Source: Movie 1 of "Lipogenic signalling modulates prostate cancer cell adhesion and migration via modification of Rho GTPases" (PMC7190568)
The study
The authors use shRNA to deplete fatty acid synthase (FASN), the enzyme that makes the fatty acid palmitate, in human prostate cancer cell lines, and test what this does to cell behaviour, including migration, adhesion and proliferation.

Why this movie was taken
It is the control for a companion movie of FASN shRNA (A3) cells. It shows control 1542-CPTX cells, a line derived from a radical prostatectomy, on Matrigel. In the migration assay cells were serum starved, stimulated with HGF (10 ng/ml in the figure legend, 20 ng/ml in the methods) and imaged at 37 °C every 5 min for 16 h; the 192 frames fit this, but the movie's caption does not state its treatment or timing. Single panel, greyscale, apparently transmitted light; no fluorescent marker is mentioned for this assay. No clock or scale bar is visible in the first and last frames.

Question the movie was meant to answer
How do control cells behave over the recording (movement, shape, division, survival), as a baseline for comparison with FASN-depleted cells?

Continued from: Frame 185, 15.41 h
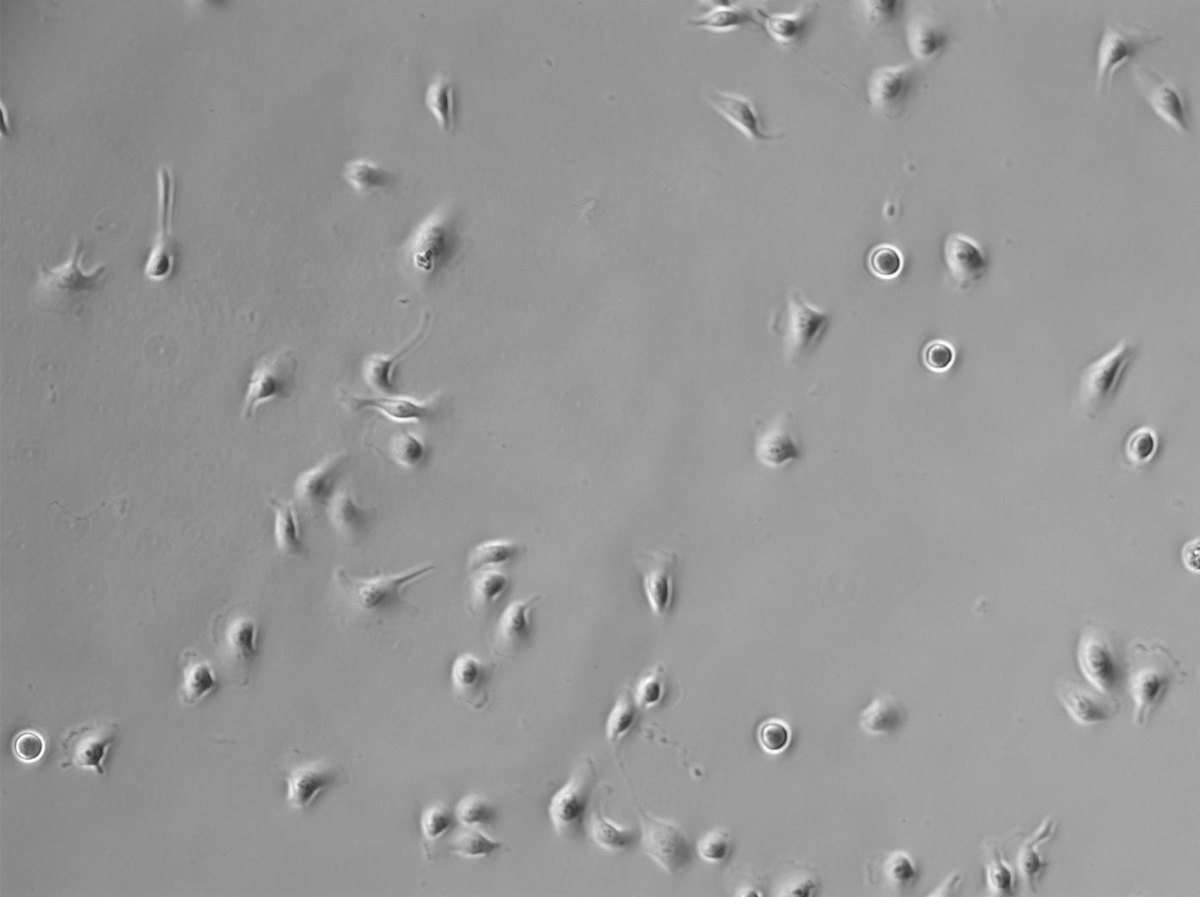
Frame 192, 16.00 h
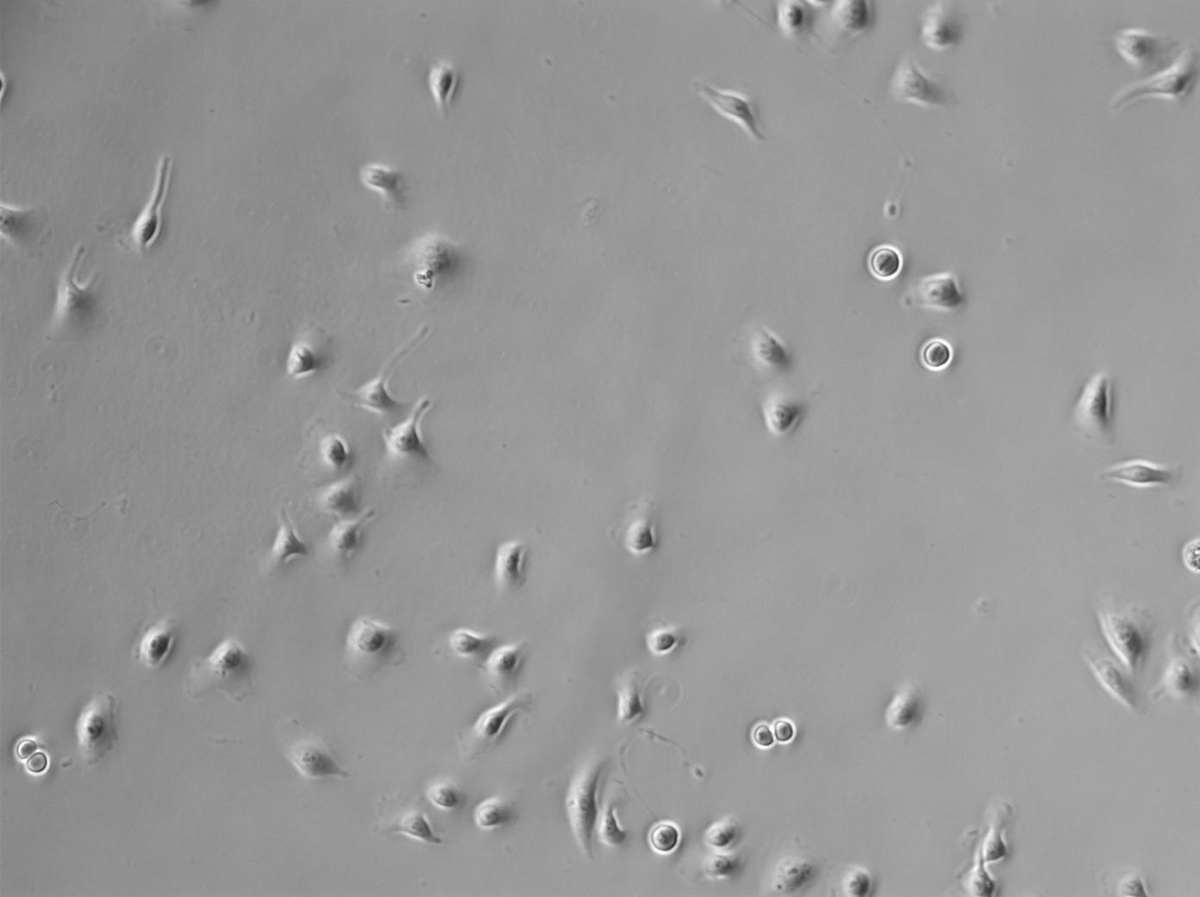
Two of the rounded cells complete mitosis, so these control cells are still proliferating at about 16 h. The lower-left sphere splits between 15.58 and 15.75 h, roughly an hour after rounding. The sphere right of centre near the bottom elongates by 15.92 h and is a doublet by 16.00 h, within an hour of rounding. A broadly spread bottom cell becomes spherical by 15.75 h, probably entering mitosis. The two upper-right spheres remain undivided, while the right-hand cell elongates into a spindle by 15.75 h, again rounding reversibly.

In the left-hand group, one cell withdraws its long process by about 15.6 h as a lamella spreads on the opposite side, probably coupling rear contraction to frontal actin assembly. The cell stretched sideways beneath the tailed spindle extends until about 15.66 h, then compacts and turns, as its neighbour below crawls free.

Just over 60 cells are now visible, against about 40 initially; observed divisions can account for most of the rise, though cells also cross the field edges. The baseline is motile, dividing, weakly cohesive and without clear death.

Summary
Control 1542-CPTX cells crawl on Matrigel as weakly cohesive individuals that alternate between migration and division. Presumably, actin assembly pushes lamellae forward, integrin adhesions grip the matrix and actomyosin pulls in the rear. None of these molecules is labelled. At 0 h about 40 mostly compact cells sit scattered. By 1.3 h many travel one to two body lengths without a shared direction, and they keep doing so: the median net displacement stays near one body length per 75 minutes in every quarter of the recording. Tails stretch and retract (for example 1.5–1.7 h), and front and rear can be reassigned within about half an hour (around 11.6 h). Contacts form and usually break; those in the left-hand group lasted longer, but largely parted by 13.1 h.

Mitotic cells stop crawling, round up, split, re-spread and crawl again. The first clear division after the opening doublet comes at 3.2 h; divisions are conspicuous between about 4.4 and 8.1 h, when all seven spheres present at 6.12 h divided, and continue to 16.0 h. At least 22 divisions are visible, enough to account for most of the rise to just over 60 cells. The time from rounding to doublet ranges from about half an hour to more than 2.5 hours.

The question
The movie answers this partly. Qualitatively the baseline is clear: control cells are motile without common direction, change shape continually, divide throughout and show no clear death. The 0.00 and 16.00 h frames show dispersal and rising number, although cells also cross the field edges. The spheres at 6.12 h and doublets at 13.74 and 16.00 h show division, and 11.64 h shows the range of migrating shapes. One granular edge cell stayed inert from start to finish and may have been dead already.

Absolute speed needs a scale bar, and persistence over many hours needs complete single-cell tracks. The movie cannot show an effect of HGF or FASN without the unstimulated and FASN-depleted comparisons.

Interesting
First, sister cells sometimes re-adhere unequally. One daughter born near 13.4 h stayed round beside or on its flat sister for about 1.8 h, then flattened within 10 minutes, whereas another pair spread in about 25 minutes. The lag is well supported; limited matrix access is my guess. Confocal z-stacks with paxillin and membrane reporters, or confined division axes, would test it.

Second, rounding does not always mean mitosis. A right-hand cell rounded and elongated repeatedly between about 8.1 and 13.6 h without dividing, and similar behaviour recurred by 15.8 h. Reversible rounding is fairly certain, but identity is less sure after the cell reached the field edge near 14 h. It could reflect weak adhesion or amoeboid contractility: in other work, partial loss of adhesion makes interphase cells round through ROCK-dependent cortical remodelling that resembles mitotic rounding [PMC10165398]. A histone reporter would separate it from mitosis, and ROCK inhibition would test contractility.

Third, migrating cells leave thin strands and beaded remnants, near the bottom from about 5.3 h and at the top by 11.64 h, that persist for hours. These could be torn retraction fibres or migrasomes, which form on such fibres [PMC9786993]; I am unsure which. Tetraspanin-4 imaging or electron microscopy would distinguish them, and tracking could test whether later cells follow them.

